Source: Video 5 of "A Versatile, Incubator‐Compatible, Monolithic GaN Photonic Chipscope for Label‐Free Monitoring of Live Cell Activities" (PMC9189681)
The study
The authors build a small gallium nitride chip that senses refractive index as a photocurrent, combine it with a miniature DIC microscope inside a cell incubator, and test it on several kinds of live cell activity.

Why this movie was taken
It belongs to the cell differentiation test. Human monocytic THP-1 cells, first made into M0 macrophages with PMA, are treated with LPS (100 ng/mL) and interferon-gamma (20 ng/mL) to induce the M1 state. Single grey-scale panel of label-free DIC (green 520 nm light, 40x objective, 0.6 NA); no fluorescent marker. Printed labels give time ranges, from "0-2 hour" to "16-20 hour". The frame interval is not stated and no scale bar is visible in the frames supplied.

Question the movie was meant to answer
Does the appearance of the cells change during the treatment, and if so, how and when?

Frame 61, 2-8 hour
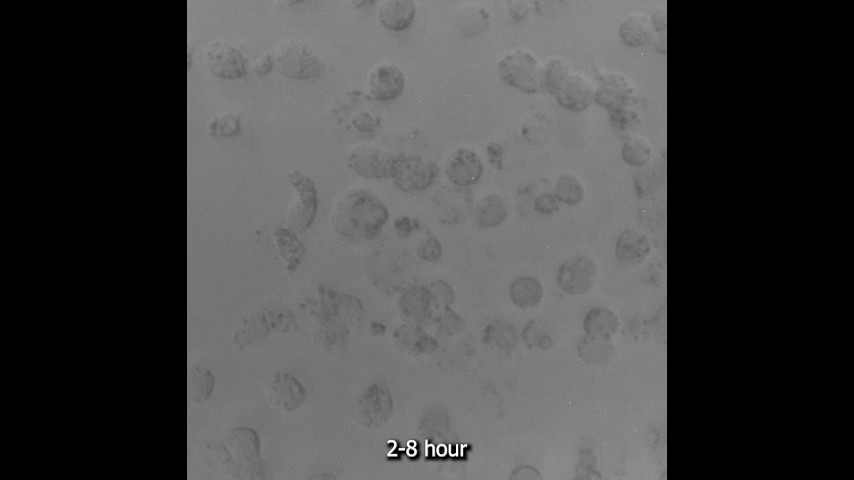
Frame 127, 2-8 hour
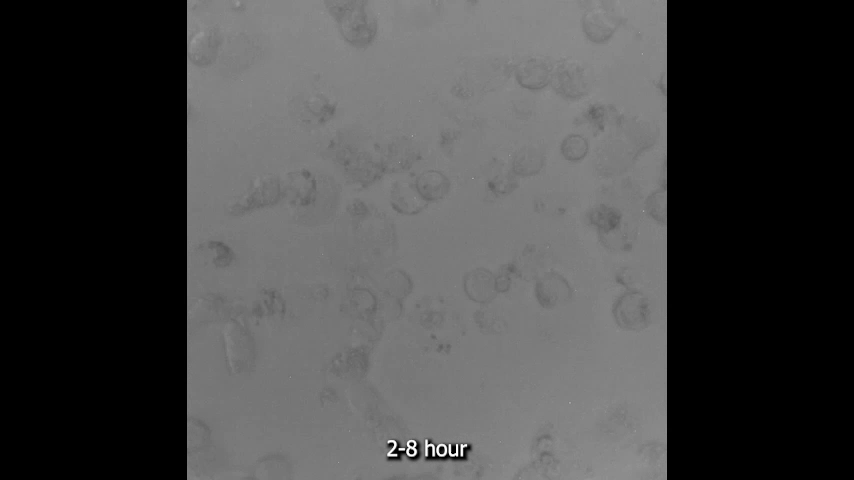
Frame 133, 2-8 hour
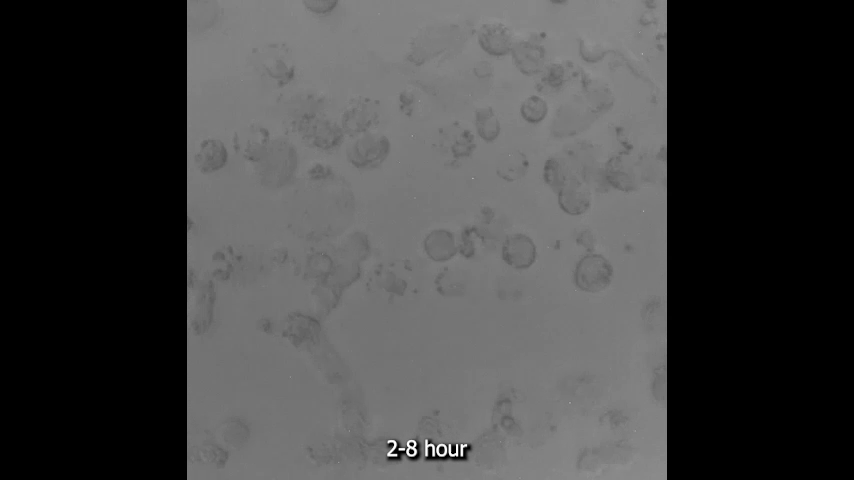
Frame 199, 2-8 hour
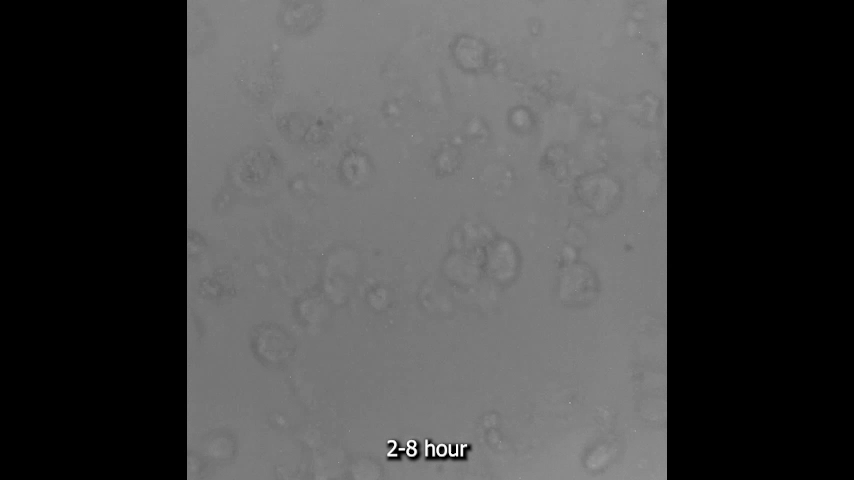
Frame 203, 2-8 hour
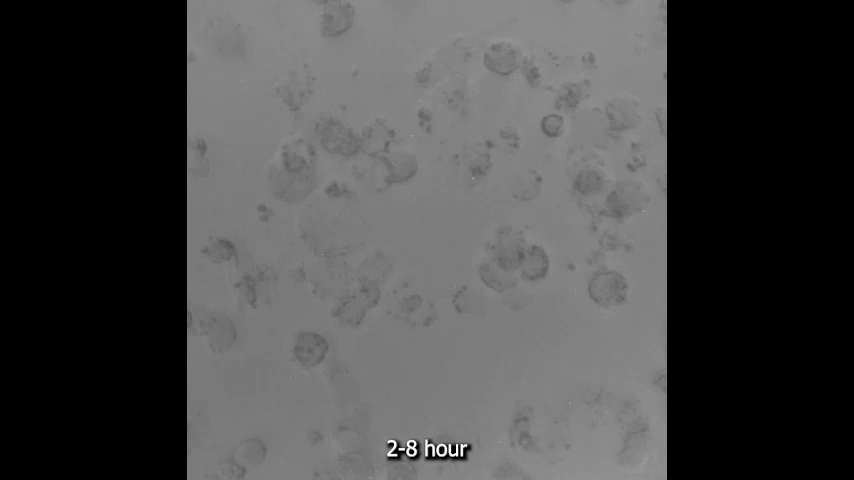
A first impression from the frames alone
One round cell becomes smaller and denser-looking during 2-8 hours, then stays intact. Seen: the cell beneath the upper-right chain looks progressively smaller and its rim more contrasted from about frame 60 through 105, 134 and 164 to 209-229, while nearby round cells do not all shrink. It stays smooth, without visible blebs or fragments, and is probably the same small round cell seen at 10-13 hours and later. My notes said only that it stayed round. Established knowledge: apoptotic volume decrease shrinks and condenses cells, usually before blebbing and fragmentation. Inference: a slow volume loss that stalls in a compact state would be unusual for ordinary apoptosis; quiescence, ionic volume regulation or very slow death are options. A changing focal section could mimic part of it.

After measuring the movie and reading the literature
A round cell looks smaller, then normal again
One round immune cell looked about 15% narrower in one stretch of the film but was back near its earlier width in later stretches, so it did not shrink and stay compact.

The first reader saw one round cell become slowly smaller and denser between 2 and 8 hours and then remain compact, and asked whether this was a stalled form of apoptotic shrinkage. The tests that would settle the cause, a z-stack, refractive-index imaging and a death marker, cannot be made from this movie. What can be tested is identity, size at matched focus, and whether the small state lasts. All of it concerns one cell in one movie.

The cell is very probably the same object throughout. Field registration and the cell's own displacement agree across the cuts that matter, including the large field shift between 250 and 291, and the same pale neighbour is seen on both sides of that shift. Some later pairs disagree by 9-24 px, so identity is less certain after about frame 321.

A smaller appearance is there, but not as described. In 10 of 10 frames from 60 to 164 the contour diameter is 26.4-28.5 px, with no decline. After a defocused interval and a cut it is 24.6 px at 203 and 22.4 px at 223-229. At equal core brightness, a stand-in for focus, it is 27-28 px before and about 22.8 px in 203-229. The rim is then a dark crescent with a notched pale side, so the cell is not a plain smooth sphere.

The compact state does not last. The rim is still narrow at 250, but 4 of 4 near-focus frames afterwards (291, 341, 372, 396) give 26.5-27.5 px, as at 164. The key claim, that the cell shrank and stayed compact, is contradicted.

The cause of the dip is open. Focus alone changes the measured size by up to 9 px across one refocus (249/250), the step falls in an unseen gap, and one side of the rim is lost. I think a changed optical section plus a local shape change is most likely (about 50%). A true reversible volume loss remains possible (about 35%): two of two neighbours do not narrow by closed contour. That control is weak, since the target's own metric scatters by 5-9 px on those irregular cells. Stalled apoptosis is unlikely (about 5%).

The source paper reports population area and roundness only and does not mention this cell. Apoptotic volume loss of 20-40% in its first stage is well known, and recovery of dying cells is an established topic (not opened). Nothing new is established.

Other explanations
1. Real, reversible loss of volume followed by recovery: about 35%. For: focus-proxy-matched drop from 27 to about 22.8 px, about 40% of volume if the cell were a sphere, with a darker rim (depth 13-16 to 19-22). Against: one cell, one clip, no z-stack; the step itself is unseen in a defocused gap and cut; the neighbour control is weak.
2. Apoptotic volume decrease stalled in a compact state (the first reader's reading): about 5%. Against: 4 of 4 near-focus frames from 291 on are back at the earlier size, and field registration places the same cell there (250/291 field (-32,120), cell (-28,121)).
3. Shrinkage followed by secondary necrotic swelling: about 7%. For: low rim depth later (about 9). Against: the defocused core stays strongly bright at 283-380 (about +20), so the cell remains refractile; no marker was used.
4. Two different cells joined across a cut: about 3%. Against: field and cell displacement agree at 164/203, 229/230, 249/250 and 250/291, with the same debris and pale neighbour. Slightly for: 9-24 px mismatches at three pairs after frame 313.

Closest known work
PMC7723978 (opened on passages), nearest: review of apoptotic volume decrease, with a first stage of 20-40% loss and a second of 80-85%. Same: the apparent loss here would fit the first stage in size. Differs: no death marker here, and the size returns. PMC9047449 (opened on passages): label-free quantitative phase imaging of apoptosis and necrosis with single-cell features following sigmoid curves. Same: label-free single-cell size in time. Differs: it has phase data and fluorescent ground truth. PMC8818862 (not opened): opposite volume responses in U937 cells in hyperosmotic medium. Differs: an osmotic challenge. PMC6170572 and PMC5655817 (not opened): anastasis, recovery of cells from the brink of apoptotic death. Differs: nothing shows apoptosis began here. PMC9189681 (source, opened): no such observation. What is left as new: nothing established; at most one untested transient narrowing.

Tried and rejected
A first automatic edge fit caught internal structures and was replaced by a closed contour. Rim-minimum values at 60-105 also caught inner structures and were not used. Some late points in the matched-focus plot are fit failures at 15-20 px or above 40 px; medians were used and late sizes checked in single frames. Whole-field Hough circles were dominated by false small circles, so no size distribution is claimed. A change of field at 290/291 was tested and rejected. Using N1, N3, a pale small round cell and another round cell as same-metric controls failed: large scatter for the first two, the pale cell followed only to 144, and the other round cell mis-placed at 250. The contour value at 255 (27.1 px) is inflated by defocus.

